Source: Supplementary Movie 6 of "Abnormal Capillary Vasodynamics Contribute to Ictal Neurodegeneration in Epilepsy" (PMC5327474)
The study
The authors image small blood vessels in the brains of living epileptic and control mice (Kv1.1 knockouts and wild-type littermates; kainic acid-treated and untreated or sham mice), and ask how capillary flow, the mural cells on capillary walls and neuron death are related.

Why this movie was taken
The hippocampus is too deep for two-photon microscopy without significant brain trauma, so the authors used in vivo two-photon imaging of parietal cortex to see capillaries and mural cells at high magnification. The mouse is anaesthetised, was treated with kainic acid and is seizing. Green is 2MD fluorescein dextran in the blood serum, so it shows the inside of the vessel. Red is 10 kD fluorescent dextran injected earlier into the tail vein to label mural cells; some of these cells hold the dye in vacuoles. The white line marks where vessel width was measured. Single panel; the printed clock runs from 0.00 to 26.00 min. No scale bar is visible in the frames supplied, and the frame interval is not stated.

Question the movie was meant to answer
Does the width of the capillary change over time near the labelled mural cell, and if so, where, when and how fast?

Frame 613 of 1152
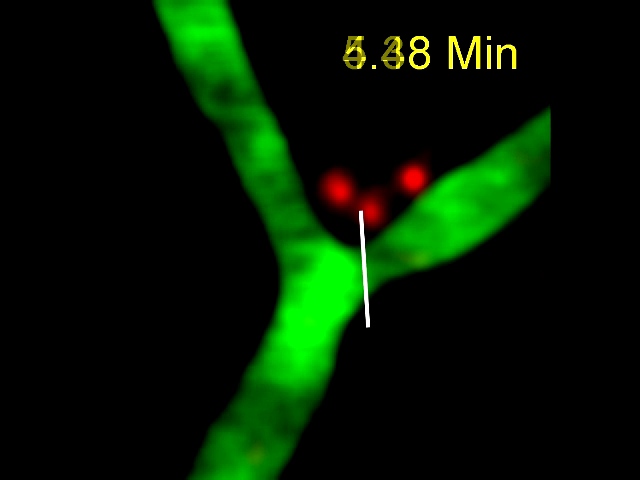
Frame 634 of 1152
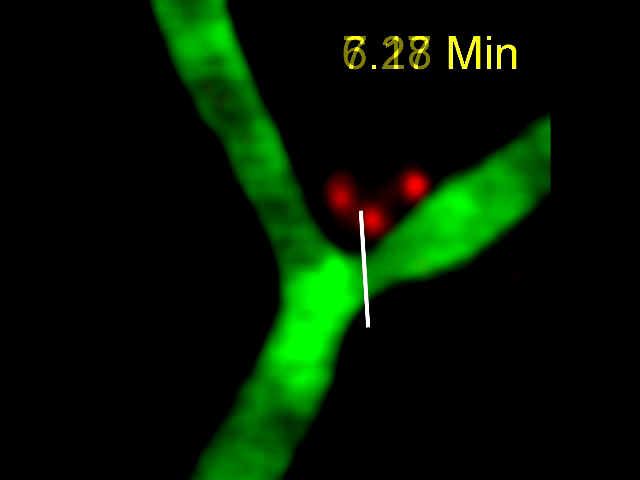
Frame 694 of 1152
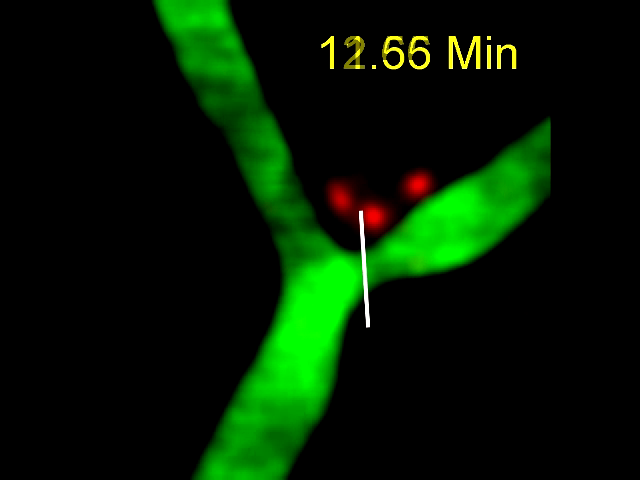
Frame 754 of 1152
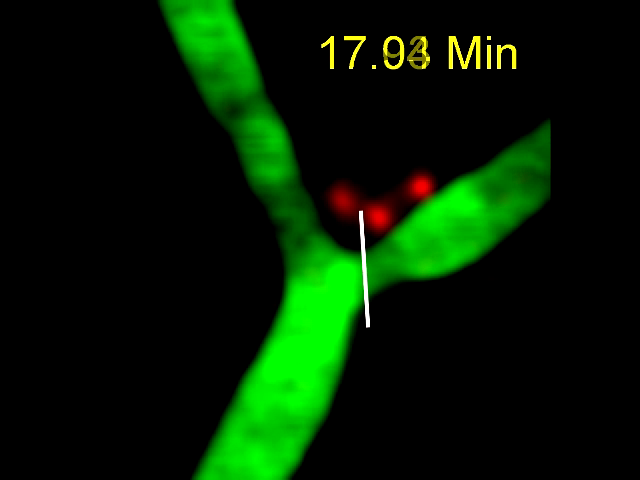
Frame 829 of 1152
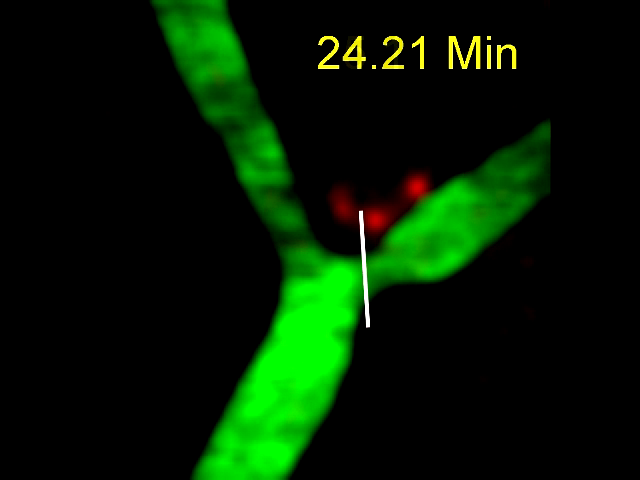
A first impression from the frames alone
Plasma signal beyond the neck rises while the neck is narrow and falls after it reopens. Seen: the wider stretch brightens and loses dark texture around 9 min, again from about 11.7 min, and looks brightest near 14.35 min. After the neck reopens it becomes dimmer and patchier. The first brightening coincides with the small early slimming of the neck. Known: red cells exclude plasma dextran, and narrow branch mouths can admit plasma more readily than cells. Inference: the pinch may act as a red-cell filter, lowering haematocrit beyond it without closing the lumen, so oxygen delivery could fall more than calibre suggests. Flow direction is unknown and focus could also change brightness.

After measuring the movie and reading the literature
Branch glow starts before the capillary pinch
One capillary branch in a seizing mouse's brain does look brighter for about eleven minutes, but the glow starts about five minutes before its mouth pinches and more of the bright images have an open mouth than a narrow one, so the movie does not show that the pinch strains out red blood cells.

The first reader saw plasma dye brighten beyond a narrowed capillary mouth and proposed that the pinch strains out red cells. The tests that would decide this (labelled red cells, cell flux on both sides, flow direction, unclipped stacks) cannot be run here. Those that could be run do not support it.

The file holds only 30 different images, about 54 seconds apart, joined by cross-fades and repeated. It shows one branch, one pinch, one mouse. I straightened the branch and measured neck width and brightness. The neck is about 43 pixels wide at first, slims to about 39, pinches to 23-33 between 12.55 and 16.14 min and has reopened at 17.03 min, broadly as the paper's trace shows. The wider stretch is about 183 grey levels at first, 205 from 7.17 to 11.66 min, 210 in the pinch and 179 late. The brightening is seen.

In its favour, all 5 narrow scans are bright, against 8 of 25 open ones. But 7 of those 8 come before the pinch. Brightness is up at 7.17 min (bootstrap interval 5.4-8.1) with the neck still 42 pixels wide, about five minutes early. When the neck then narrows, brightness hardly changes (p=0.54), and among the 5 narrow scans the tighter ones are not brighter. Overall correlation is weak (-0.34) and no better than shifted or surrogate data. That test has little power: a planted effect was only borderline. Texture does not follow neck width.

Other vessel parts also change. The lower trunk brightens in a step by 12.55 min and looks wider, and stays so; the far end of the branch dims; the red label fades. A shifting optical section or a wider change in flow could do this. I cannot separate them: edge sharpness is a coarse test, in-plane drift does not track brightness, and branch and trunk do not brighten together. The cause is untested.

Movie 1, the only other one measured, shows brightness falling beyond a closing point.

The paper reports only width for this vessel. Cortical necks followed by bulbs are described, and calibre-driven red-cell redistribution is known in artificial networks. Nothing new is established, and I score it low.

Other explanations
1. Red-cell filter at the pinch (about 10%). For: 5 of 5 narrow scans are bright against 8 of 25 open ones (Fisher p=0.009); the part nearest the neck (40-80 px) is brightest at the narrowest scan (rho -0.49, naive p=0.006, circular-shift p=0.14); normalising to left branch and node gives rho -0.42, naive p=0.02. Against: 7 bright scans come before the pinch; no dose relation inside it; fading starts before reopening; texture does not follow neck width.
2. Wider redistribution or slowing of flow in the seizure (about 35%). For: trunk step coincides with pinch onset and the branch changes earlier. Against: trunk and branch brightness do not go together (rho -0.14); flow direction and cell flux unknown.
3. Optical section shift (about 45%): for and against above.
4. Noise (about 10%). Against: box R2 0.62 and pinch against late scans p=0.001, though serial scans are not independent.
5. Whole-frame gain or bleaching: unlikely, as node and left-branch brightness stay flat.

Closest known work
Nearest opened: PMC6971292 (passages), mouse cortex precapillary sphincters: a mural-cell-ringed neck at a branch followed by a wider 'bulb', single red cells passing, and red cells sometimes stalling when it constricts in spreading depression. Same: similar shape and a pathological constriction. Differs: not a seizure; no plasma-enriched bulb in the passages read.
PMC7571285 (passages): artificial networks; dilating one channel draws more red cells into it and redistributes haematocrit. Same: local calibre alters the cell-plasma split. Differs: in vitro, dilation, cells counted.
PMC7201096 (passages): light-driven pericyte contraction cut red-cell flow by 42%. Differs: velocity, not plasma fraction.
Not opened, listings only: PMC5114676, PMC6750893.
Left as new: nothing established; only an unexplained brightness change in 1 branch.

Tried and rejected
Counting repeats as data: rejected, only 30 scans are independent images. Lags -4 to +4: strongest correlation -0.58 both one scan before and one after, best-lag surrogate p=0.24. Positive control: a planted 1 grey level per pixel gives circular-shift p=0.07, so correlation tests on one event are weak and their failure is not proof of absence. Segmentation thresholds and windows: rho -0.37 to 0.00. In-plane drift as the cause: rho 0.05. Edge sharpness: too coarse; it rises weakly with brightness (rho 0.40, p=0.03) but not with neck width (0.02). Normalising to left branch and node: the peak still precedes the pinch (216 against 207). One common cause for trunk and branch: not supported, rho -0.14. My first label, artefact, was withdrawn because an optical cause is not shown.

